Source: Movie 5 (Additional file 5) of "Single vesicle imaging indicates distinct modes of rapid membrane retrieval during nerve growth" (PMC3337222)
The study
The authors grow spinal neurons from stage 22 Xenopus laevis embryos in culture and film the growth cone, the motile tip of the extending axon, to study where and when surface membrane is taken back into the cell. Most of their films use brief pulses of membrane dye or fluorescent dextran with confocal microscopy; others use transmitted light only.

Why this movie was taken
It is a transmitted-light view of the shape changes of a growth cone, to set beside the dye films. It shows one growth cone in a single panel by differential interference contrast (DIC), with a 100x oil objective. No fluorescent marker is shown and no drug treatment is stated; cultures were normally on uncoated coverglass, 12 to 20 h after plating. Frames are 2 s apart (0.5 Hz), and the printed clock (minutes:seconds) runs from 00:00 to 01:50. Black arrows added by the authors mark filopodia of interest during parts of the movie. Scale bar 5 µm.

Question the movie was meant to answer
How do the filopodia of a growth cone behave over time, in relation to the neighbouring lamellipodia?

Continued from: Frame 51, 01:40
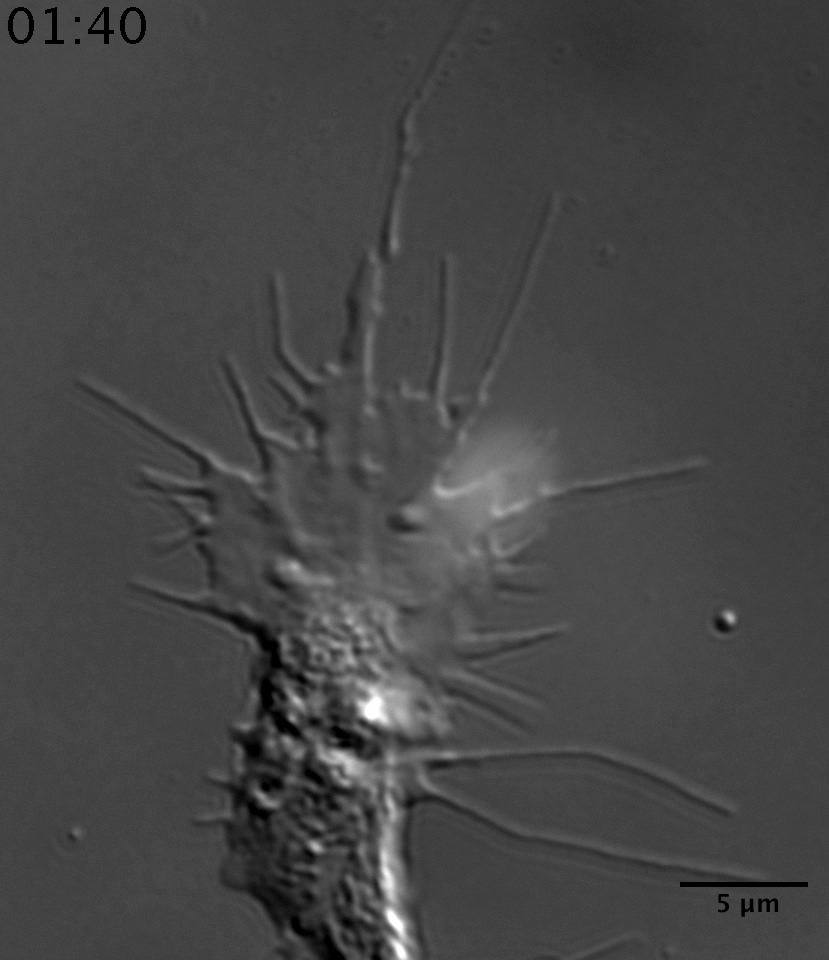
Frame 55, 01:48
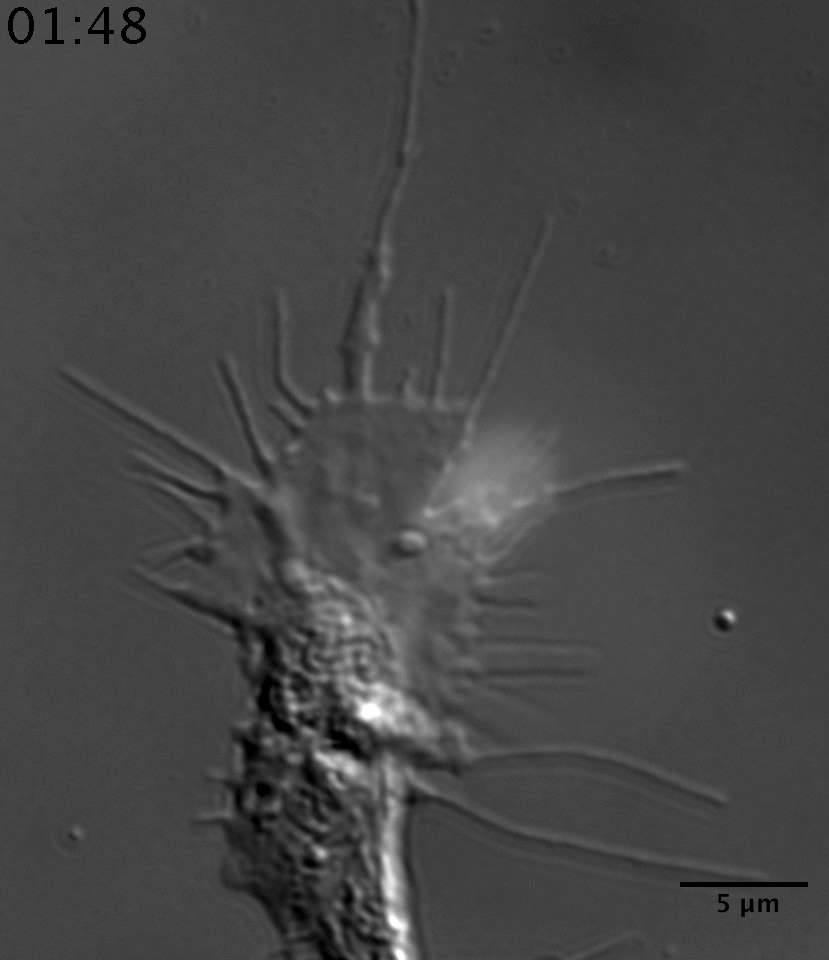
The growth cone raises a smooth fold along the root of the nearer long right-flank filopodium. From 01:42 the fold links the granular central domain to the shaft, and by 01:46 the free shaft emerges from its tip about 1 µm farther out. The granules themselves advance only 0.3–0.4 µm and stay behind the smooth part. A membrane fold drawn along the root therefore fits better than the engorgement known from other growth cones, in which organelles and microtubules follow actin bundles.

The inward-moving disc travels about another micrometre and becomes a compact, rounded, sharply outlined body by 01:48. That strengthens the case for a macropinosome-like vacuole here, without proving it is sealed.

Along the front, the sheet's folds smooth into a nearly straight margin, while several filopodia shorten by 0.7–1.3 µm. The leading extension's outer thread loses its kink and swings upright by 01:42, too abruptly for assembly. In contrast, the longest opposite-flank filopodium gains roughly 1 µm while its root slips inward, so tip assembly there outpaces flow. Two right-flank fan spikes swing parallel, one gaining over 1 µm, so filopodia remain individually controlled.

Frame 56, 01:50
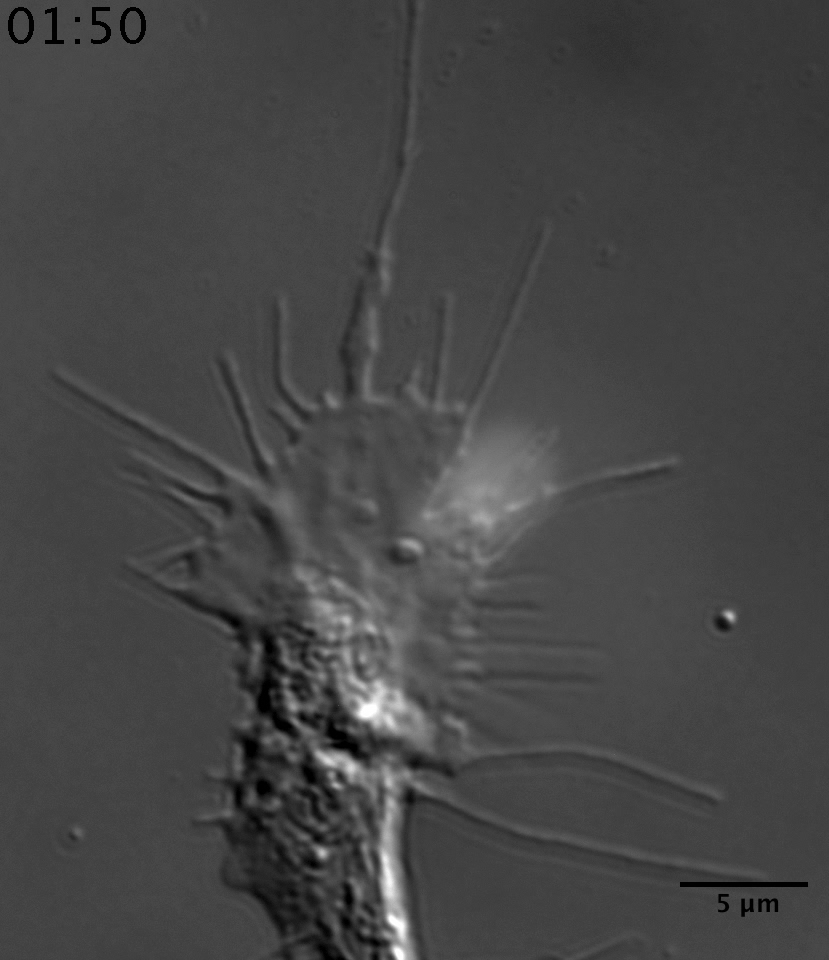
The growth cone ends the movie with its actin-rich periphery still flowing inward. In these 2 s the rounded, vacuole-like body moves about 0.3 µm farther toward the central domain, and the faint second body about as far. The second remains recognisable as a separate low-relief structure, so it may be passing through focus rather than reopening.

At the nearer right-flank filopodium, the fold's outer end opens into a thin loop and a narrow tip that slips back roughly 0.3 µm, while the granular part stays put. Organelles still do not follow the fold outward.

The front margin now bows between its spikes as its corners slip back, while the longest opposite-flank filopodium gains about 0.3 µm. Behind it, two spikes appear to meet near their tips, framing a triangular gap that a veil could fill.

Over the whole movie, filopodia repeatedly swing, merge or join the adjoining lamellipodium, with individual lengths still changing independently.

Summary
This growth cone explores by continually rebuilding its actin-rich rim while its organelle-packed central domain stays nearly in place relative to particles on the glass. In growth cones generally, actin assembly pushes the edge out and retrograde flow carries the network inward, so local imbalance probably drives these shape changes. The first arrowed filopodium slid rearward by 1.6–1.9 µm, root and shaft together, onto the lamellipodium (00:00–00:16), then disappeared as a separate shaft (00:20–00:24). Two right-flank filopodia aligned and probably zipped (00:24–00:30). A side spike's root travelled about 3 µm rearward along the leading extension and joined the sheet's front margin (00:04–00:50). New filopodia grew from the lamellipodium's rear corner (00:36–00:50), then apparently folded back over the sheet and faded into it (00:52–01:04). A right-flank veil spread, smoothed, then retreated while its bordering filopodia persisted (00:56–01:16). Later the opposite front flank filled with sheet, taking in a long filopodium that was also withdrawing (01:24–01:32), a toothed fan spread near the right flank, and two disc-like bodies moved inward (01:18–01:50). The cell redistributed its periphery without clear axon advance.

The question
The movie answers this partly. It shows that many filopodia are short-lived as separate structures and exchange places with lamellipodium: they sweep onto the sheet, or sheet spreads along or between them, and they often end by joining it or a neighbour rather than simply shortening. The best evidence is 00:00–00:24, 00:34–00:36, 00:52–01:04, 01:12–01:14 and 01:24–01:30. New ones also arise from the sheet's edge (00:36–00:42). The relation is not fixed, since long filopodia outlasted the right-flank veil (01:10–01:16). Whether bundles fuse, dismantle or fold onto the upper surface remains uncertain, because DIC does not identify actin and focus changes can mimic appearance or loss. Nor can DIC show membrane retrieval. In the authors' dye film of another growth cone (Movie 4), a filopodium meets the lamellipodium and vanishes, and bright dye spots then appear at the margin within seconds, so these contacts are plausible retrieval sites.

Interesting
First, several structures move inward at similar speeds: the first arrowed filopodium and the side spike's root at about 0.1 µm per second, and two discs at 0.12–0.15 µm per second. One disc travelled about 4 µm between 01:18 and 01:50 and became compact and rounded. Shared retrograde flow would explain all of these, and the discs could be macropinosome-like vacuoles. I am fairly confident of the movement, moderately of the shared cause, and not that either disc is sealed. Dextran pulse and washout, with an actin marker, would test this.

Second, the rear-corner filopodia foreshortened to a knob, then aligned lines appeared across the sheet (00:52–00:58). Folding back could return membrane and actin without disassembly at the tip. My confidence is moderate. Fast three-dimensional imaging of membrane and actin would separate folding from independent ribs.

Third, right-flank filopodia survived their veil's retreat, and the nearer one later kinked and bowed (01:32–01:50). Bundles may outlast branched actin, while bowing may reflect lost tension. I am confident of the persistence, less so of the cause. Arp2/3 or myosin II inhibition, with adhesion and actin markers, would test it.

